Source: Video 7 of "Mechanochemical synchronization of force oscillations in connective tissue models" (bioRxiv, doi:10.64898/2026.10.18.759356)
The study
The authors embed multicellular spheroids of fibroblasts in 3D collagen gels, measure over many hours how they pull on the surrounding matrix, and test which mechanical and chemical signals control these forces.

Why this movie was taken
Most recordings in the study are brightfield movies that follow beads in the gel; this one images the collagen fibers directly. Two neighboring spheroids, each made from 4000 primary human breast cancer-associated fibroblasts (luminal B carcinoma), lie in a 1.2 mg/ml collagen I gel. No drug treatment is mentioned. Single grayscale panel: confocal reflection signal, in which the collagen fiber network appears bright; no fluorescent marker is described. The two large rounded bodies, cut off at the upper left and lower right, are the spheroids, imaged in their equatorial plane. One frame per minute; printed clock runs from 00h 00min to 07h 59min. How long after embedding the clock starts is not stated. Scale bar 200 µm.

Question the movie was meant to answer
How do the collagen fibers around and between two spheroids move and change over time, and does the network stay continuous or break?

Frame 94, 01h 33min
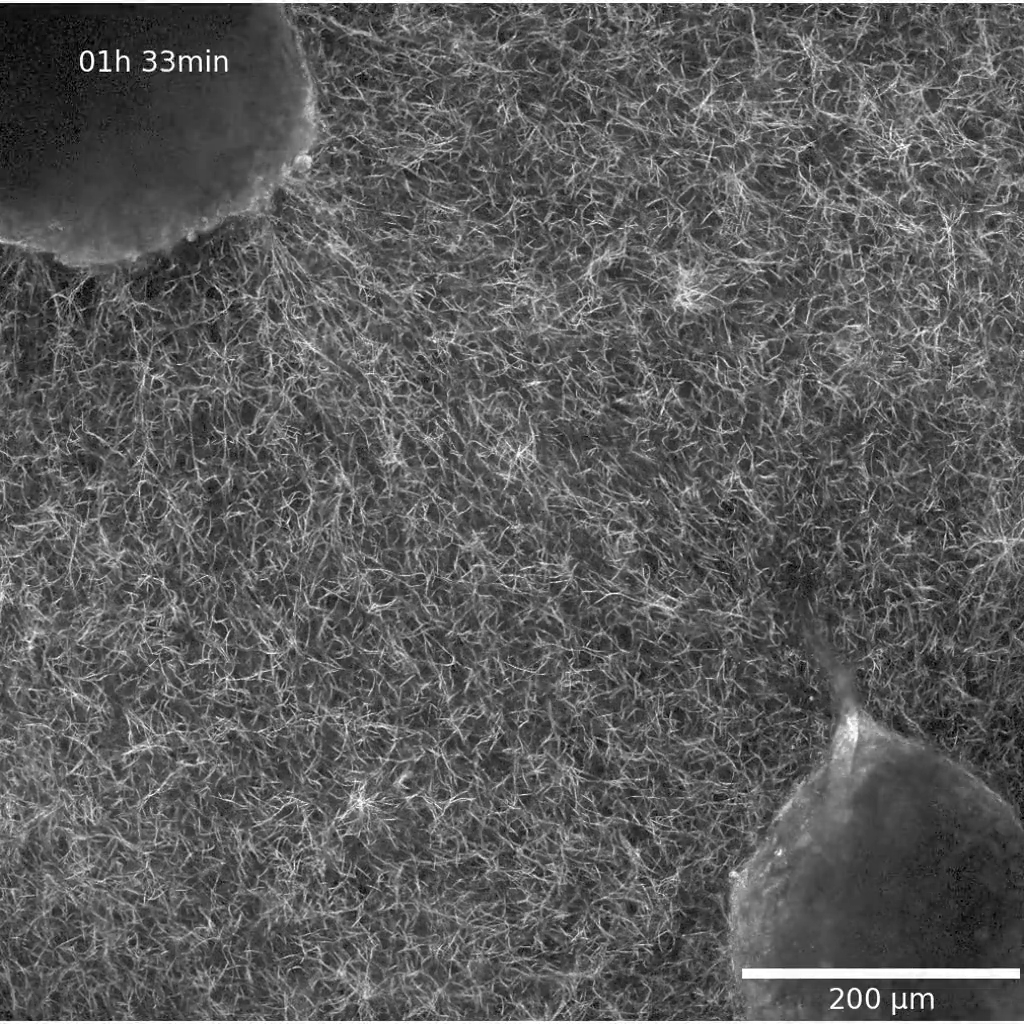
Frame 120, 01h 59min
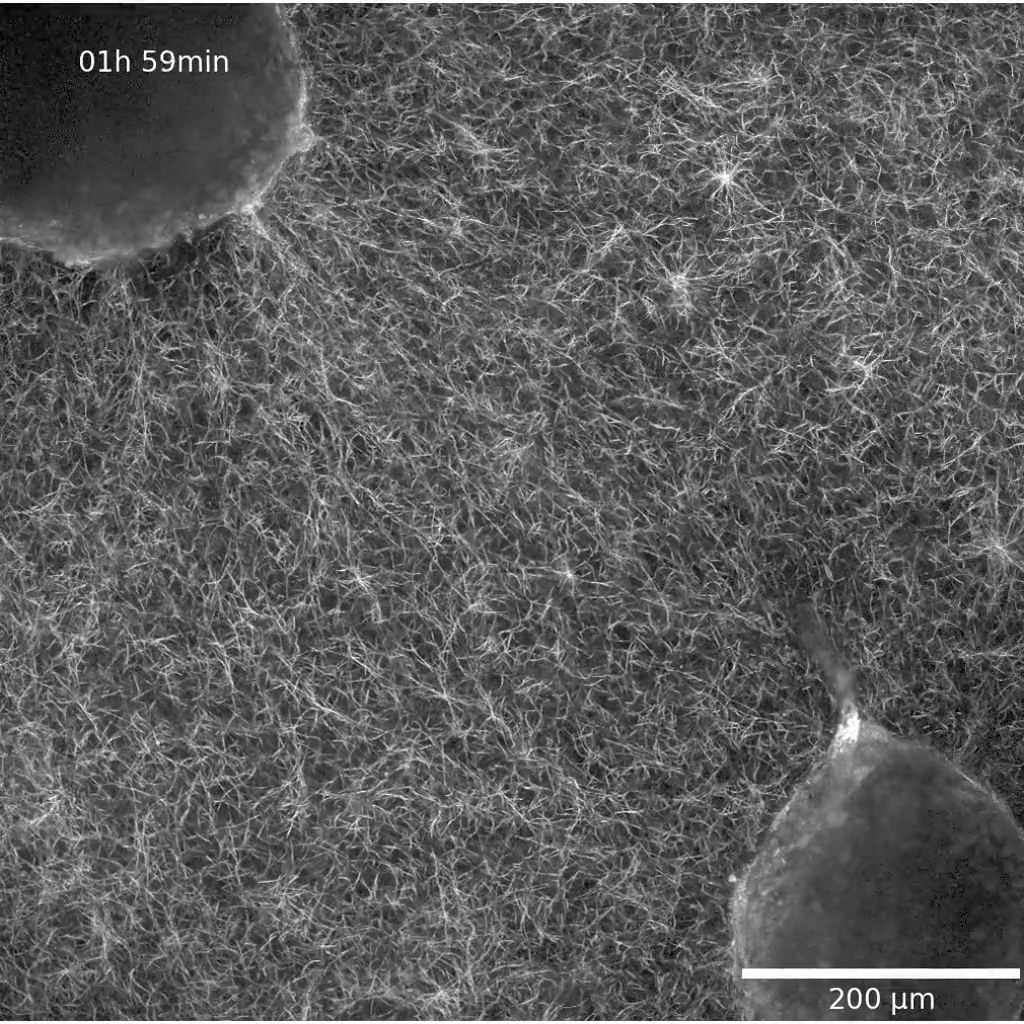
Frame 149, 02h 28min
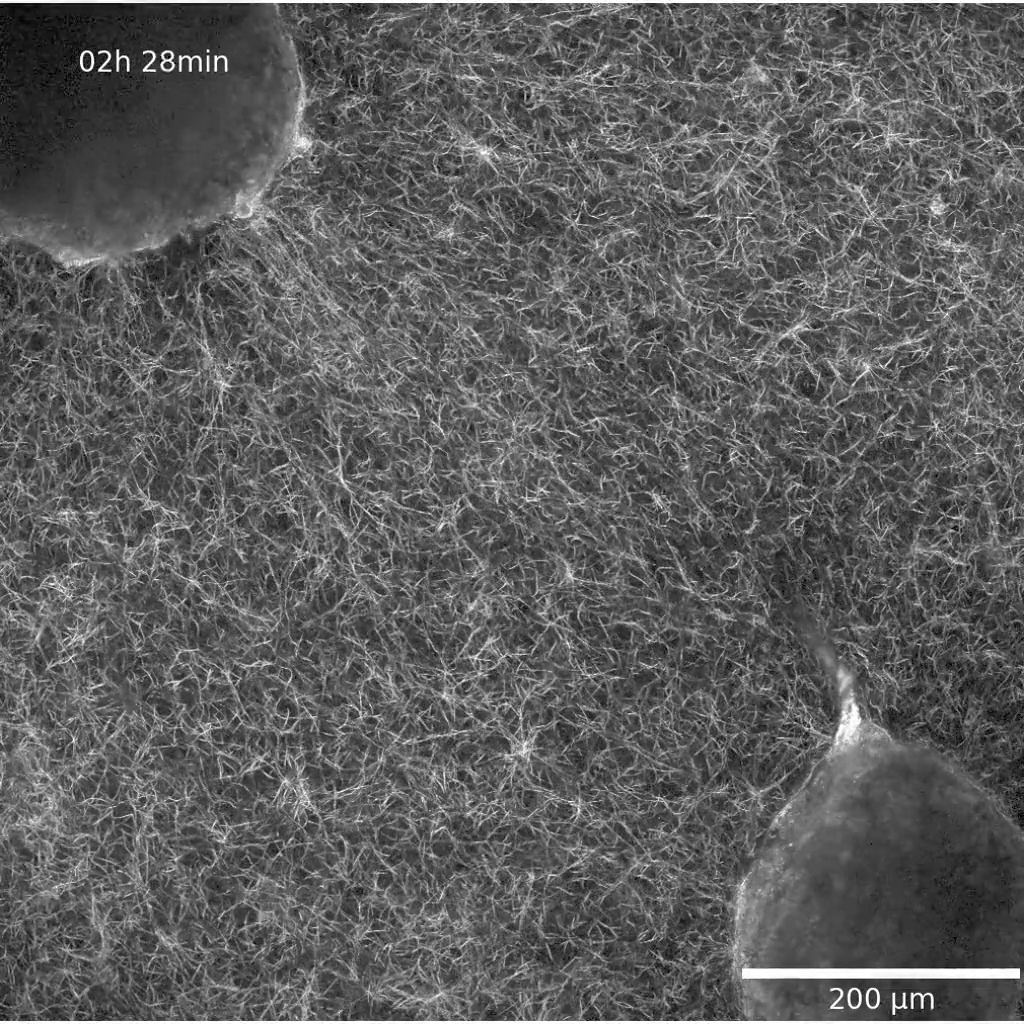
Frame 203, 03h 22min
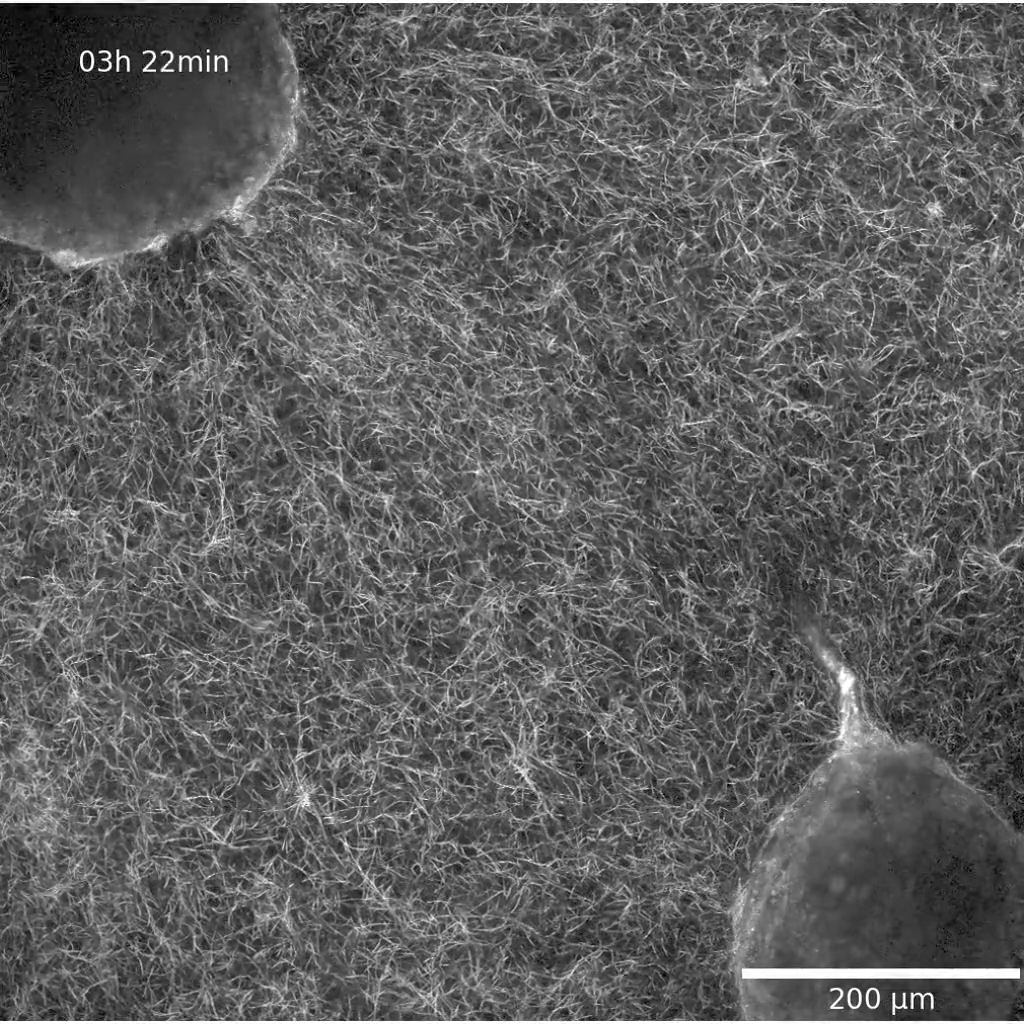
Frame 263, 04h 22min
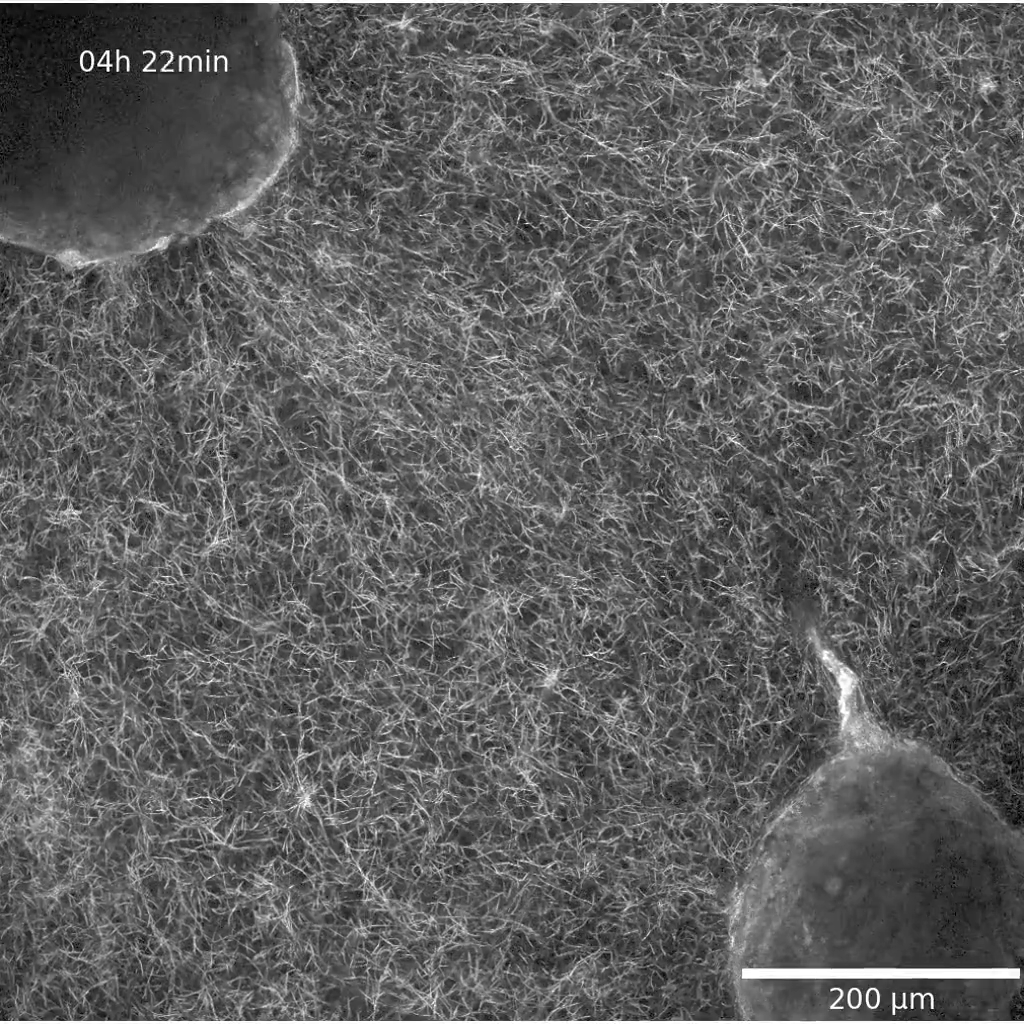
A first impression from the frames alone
The brightest collagen in the strand moves outward while the cells pull inward. Around 01h 33min to 01h 59min the brightest reflective material sits at the spheroid border. It is in the neck by 02h 44min, mid-strand at 04h 20min and in the outer part at 06h 23min. By 07h 59min the brightest part is at the far end, joined to the spheroid only by thin, roughly parallel fibers. By eye on the contact sheets, the peak shifts outward by several tens of micrometres in the laboratory frame, and more relative to the receding border. The notes stress that the tip stays fixed, but the intensity distribution does not. Contraction is normally expected to pile collagen up at the pulling surface. Possible causes are a cell moving along the strand and compacting collagen as it goes, a compaction zone spreading toward a fixed anchor, or a dense plug being stretched away from the spheroid. A tilted bundle seen in a drifting section could mimic part of this, especially the step near 06h 40min. Most of the progression before then is gradual.

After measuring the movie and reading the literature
Bright collagen's outward move is mostly a sectioning effect
In one collagen strand the brightest part shifts away from a contracting cell cluster, but the fibers in the strand barely move and most of the shift happens while the imaged layer is changing, so it is probably mostly a tilted strand cut at new heights as the sample sinks.

What could not be tested comes first: without a z-stack, neither the strand's tilt nor the direction in which the imaged plane travels can be shown. This is one strand in one movie, and 0 of 3 other movies opened can replicate it.

A contracting fibroblast cluster should gather collagen at its surface, so a bright zone leaving that surface would be surprising. The zone does change place: the brightest position goes from 64 to 143 µm along the strand. The collagen does not travel with it in the plane. Bright patches switch on at fixed places and the inner ones fade. Texture at 7 of 7 points moves outward by at most 2.6 µm in any interval, while the centroid shifts about 57 µm; a planted drift of 10-20 µm was recovered to within about 2 µm at every point.

Most of the shift accompanies a change of imaged layer. In 4 of 4 distant gel patches, fibers are replaced in frames 372-412 (correlation 0.09-0.16, even after a lateral search), when the centroid jumps 27.6 µm, and in frames 94-149, when it moves 11.1 µm. In frames 263-340 they persist (0.79-0.89) and it moves 2.0 µm. Over 21 non-overlapping windows, gel replacement correlates with strand profile change (Spearman 0.89) and with centroid shift (0.56). The authors' caption says the spheroids gradually move towards the bottom of the dish. A tilted bundle cut at new heights is the best explanation for most of the shift, about 75% likely.

It is not the whole account. In frames 180-360, with little gel replacement, 14 of 17 half-overlapping windows still move outward. When the gel pattern partly returned, the strand returned in only 5 of 31 heavily overlapping triples. Without the burst, the centroid relation is weak (0.39; 0.35, p = 0.16, without overlap). The strand also changes more than 4 of 4 gel patches over frames 178-340. A slow in-place brightening towards the tip may therefore be real; I put it at 18%. A cell inside the strand cannot be tested without markers.

Six figures were viewed (Figs 1, 4, 6, 7, Extended Data 1, 2); none plots this strand over time. Dense aligned tethers between contracting clusters are known (PMC11244807), and the group's earlier methods guard against sinking spheroids (PMC7192581). The strand is a known kind of structure; its reported outward movement of collagen is not supported.

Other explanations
1. Outward in-plane transport of a dense plug: rejected by tracking (at most +2.6 µm in any interval against about 57 µm). Under 3%.
2. In-place brightening that spreads outward (compaction front): about 20% as a real minor contributor in frames 178-372, about 10% as the main cause. For: fixed bands switching on, outward drift in 14 of 17 quiet windows, no reversal with the gel plane in 26 of 31 overlapping triples. Against: inner bands also fade, and the largest shift coincides with whole-field fiber replacement; after frame 412 only 1 of 5 windows moves outward, though the zone may by then have reached the tip.
3. A cell moving along the strand and compacting collagen: untestable here, no membrane or nuclear marker. A rounded dark spot sits at the tip, identity unknown. About 5%.
4. Dense plug left behind as the spheroid retracts and stretches the neck: border recession in section and thin fibers near the base are seen, but do not explain a laboratory-frame shift. About 5% as main cause; may add to the border-frame distance.
5. Lateral drift, saturation, splicing: gel drift along the axis about 1 µm or less in the 6 intervals measured; a check excludes the others. Rejected.

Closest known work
Nearest: PMC11244807 (passages read): dense aligned tethers joining contracting cells or clusters, matrix 3-5 times denser, cells advancing along them. Same: a dense aligned band pointing between contracting clusters. Different: no outward travel of the bright maximum in the passages read. Left as new: only the possible slow outward brightening in frames 178-372, unproven.
PMC7192581 (passages read): same group's assay; Video 1 is confocal reflection around a Luminal B spheroid in 1.2 mg/ml collagen, and methods use a bottom layer to stop spheroids sinking. Different: single spheroids, no strand in the passages read.
PMC2691583 (opening only): strain aligns and densifies collagen. PMC5206731 (opening only): collagen alignment around tumor spheroids. Neither was opened, so neither is a test.

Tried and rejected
Lateral drift, saturation and splicing. A first texture tracker recovered only about 20-90% of a planted shift and was replaced by template matching; the first tracker's per-interval strand motions in a check are also not used. An 82-window correlation used overlapping windows and was replaced by non-overlapping ones. The reversal test did not support a pure section effect and is reported as such. The upper spheroid's edge was too noisy.

